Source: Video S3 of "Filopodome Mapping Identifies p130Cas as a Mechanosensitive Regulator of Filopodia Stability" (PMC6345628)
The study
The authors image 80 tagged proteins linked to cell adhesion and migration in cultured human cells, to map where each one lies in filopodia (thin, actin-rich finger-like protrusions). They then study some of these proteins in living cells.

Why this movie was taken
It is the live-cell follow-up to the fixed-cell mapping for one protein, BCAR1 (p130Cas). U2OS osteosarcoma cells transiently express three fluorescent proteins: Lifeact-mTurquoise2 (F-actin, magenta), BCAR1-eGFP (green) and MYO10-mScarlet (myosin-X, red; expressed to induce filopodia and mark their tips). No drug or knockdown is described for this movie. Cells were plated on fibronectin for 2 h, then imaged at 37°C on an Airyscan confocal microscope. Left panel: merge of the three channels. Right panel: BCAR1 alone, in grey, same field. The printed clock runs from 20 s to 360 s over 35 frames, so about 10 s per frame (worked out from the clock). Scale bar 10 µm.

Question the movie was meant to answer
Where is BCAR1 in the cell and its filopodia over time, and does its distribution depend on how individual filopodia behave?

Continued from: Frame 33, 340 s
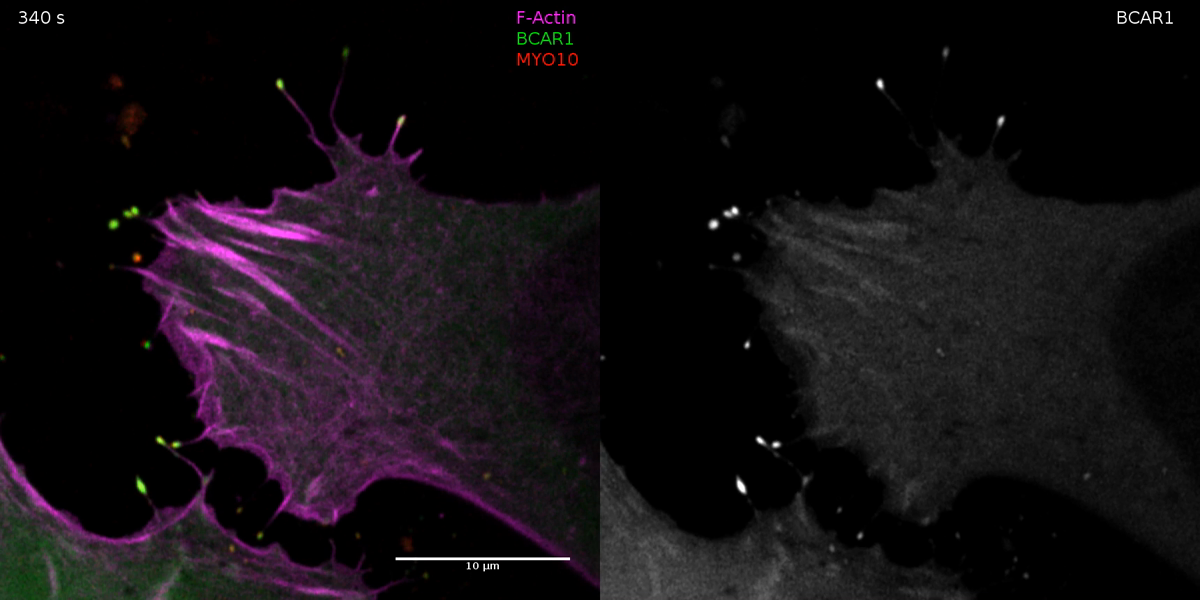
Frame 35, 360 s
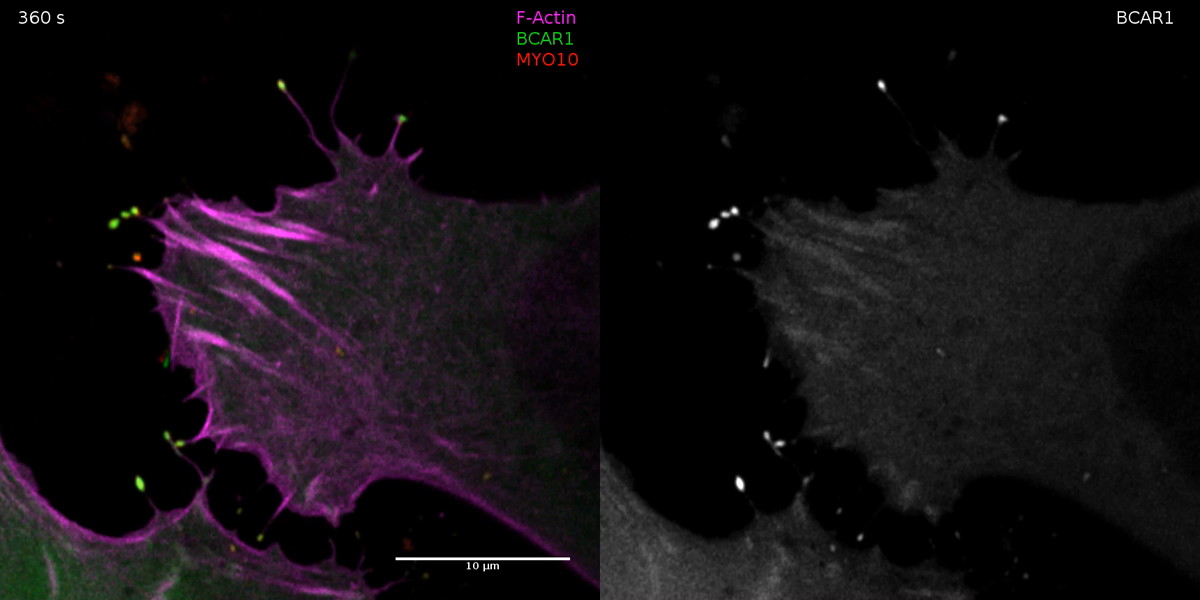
The main cell lays one more left-edge filopodium against its margin, and this time BCAR1 fades on arrival. The swinging tip speeds up, moving about 0.5 µm by 350 s and nearly 1 µm more by 360 s, and ends as a fainter BCAR1 streak beside the edge. The filopodium's shaft is the straight actin bundle now lying along that edge through the thin sheet; it has turned by roughly 50° since 290 s without shortening much. Just below, the sheet recedes between spikes and leaves a concave, actin-dense margin, probably under contraction.

The neighbour's filopodium still crosses beside the main cell's lower-left tip, with the two BCAR1 spots about 1 µm apart and BCAR1 along the neighbour's shaft, so the contact or overlap neither breaks nor tightens. At the upper protrusion, the middle filopodium nearly vanishes in BCAR1, MYO10 and actin together, as expected if it leaves the focal plane; the left one stays bright.

The brightest left-edge tip has held throughout. Across the movie, BCAR1 persists at stable tips, but moving ones may gain, keep or lose it, so brightness alone does not predict a filopodium's fate.

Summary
U2OS cells extend filopodia as actin bundles, grip fibronectin, probably through integrins, and pull back on them. MYO10 is known to walk to filopodium tips. BCAR1 has no motor and probably joins adhesion complexes there. At 20 s BCAR1 is already far brighter at many tips than in the cell body, with faint streaks along thick actin bundles. From 50 to 130 s the upper protrusion turns its edge into longer filopodia, and BCAR1 gathers at two of their tips. From 150 to 210 s a left-edge tip withdraws with bright BCAR1 and partly re-extends, leaving some BCAR1 behind; the filopodium then pivots sideways and its tip lands on the margin at 290 s. From 200 s the neighbour's filopodium sweeps across a main-cell filopodium and stays crossed with or beside it; it keeps BCAR1 at its tip. From about 290 s loss of filopodia becomes prominent in the main cell: one upper filopodium snaps back at 310-320 s, and others return to the margin, where BCAR1 fades. The brightest left-edge tip does not move, and a bright neighbour tip stays within about 0.7 µm, throughout.

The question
The movie answers where BCAR1 is clearly: it concentrates at filopodium tips throughout, usually with MYO10, with weaker signal along actin bundles, probably in focal adhesions (20-360 s).

It answers dependence on behaviour only partly. The steadiest tips keep strong BCAR1 (20, 130, 210, 310 and 360 s). Moving tips vary: some gain it during advance (60-100 s at the upper protrusion), some keep or gain it while withdrawing or swinging (170, 290 and 320-350 s), and some lose it, mainly on reaching the margin (300, 330 and 360 s). Stability therefore goes with retention, but brightness does not predict fate. Several fadings and recoveries, such as the right upper tip before 130 s, the lower-left tip at 190-270 s and the middle upper tip after 320 s, occur in BCAR1, MYO10 and actin together, and the cell body also brightens and dims by about a third, so these are better read as focus or height changes than as BCAR1 exchange. The brightest tips saturate the display, so gains there cannot be seen. Few filopodia and MYO10-induced protrusions also limit the conclusion.

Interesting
1. MYO10 and BCAR1 uncouple at one left-edge spot, which stays MYO10-rich for the whole movie with only moderate BCAR1, even while an actin sheet covers and leaves it. It could be a tip lacking active integrin, or a detached remnant. In the same cell type, BCAR1 still reaches tips when MYO10 lacks its FERM domain (PMC8456781), so recruitment independent of that cargo site is plausible. Labelling active integrin and membrane, and measuring MYO10 exchange by photobleaching, would help.

2. BCAR1 sometimes brightens on tips returning to the cell (150-170, 270-290 and 290-350 s) and survives the snap-back. At 290-350 s it rises by about half while the cell body dims, so focus alone is unlikely; at 270-290 s MYO10 rises too, so the tip may simply compact. Tension might retain BCAR1, but I am moderately sure only of the brightening. Rapid z-stacks with a membrane reference, then myosin-II inhibition and traction measurement, would test this.

3. Two left-edge filopodia are lost by pivoting, not shortening: each swings by roughly 50-75° about a root inside the cell, keeps a length near 3 µm, and is laid against the margin, where its BCAR1 fades. Lateral flow of edge actin could drag an ungripped filopodium this way. Tracking actin speckles beside the root would test it.

4. The upper filopodia lengthen partly because the cell edge recedes, by about 2 µm in places and nearer 1 µm elsewhere, between 20 and 310 s. The right one ends almost where it started before it snaps back, so edge retreat accounts for most of its net lengthening, which resembles retraction-fibre formation. Photobleached marks on the shaft actin would separate tip polymerisation from edge retreat.

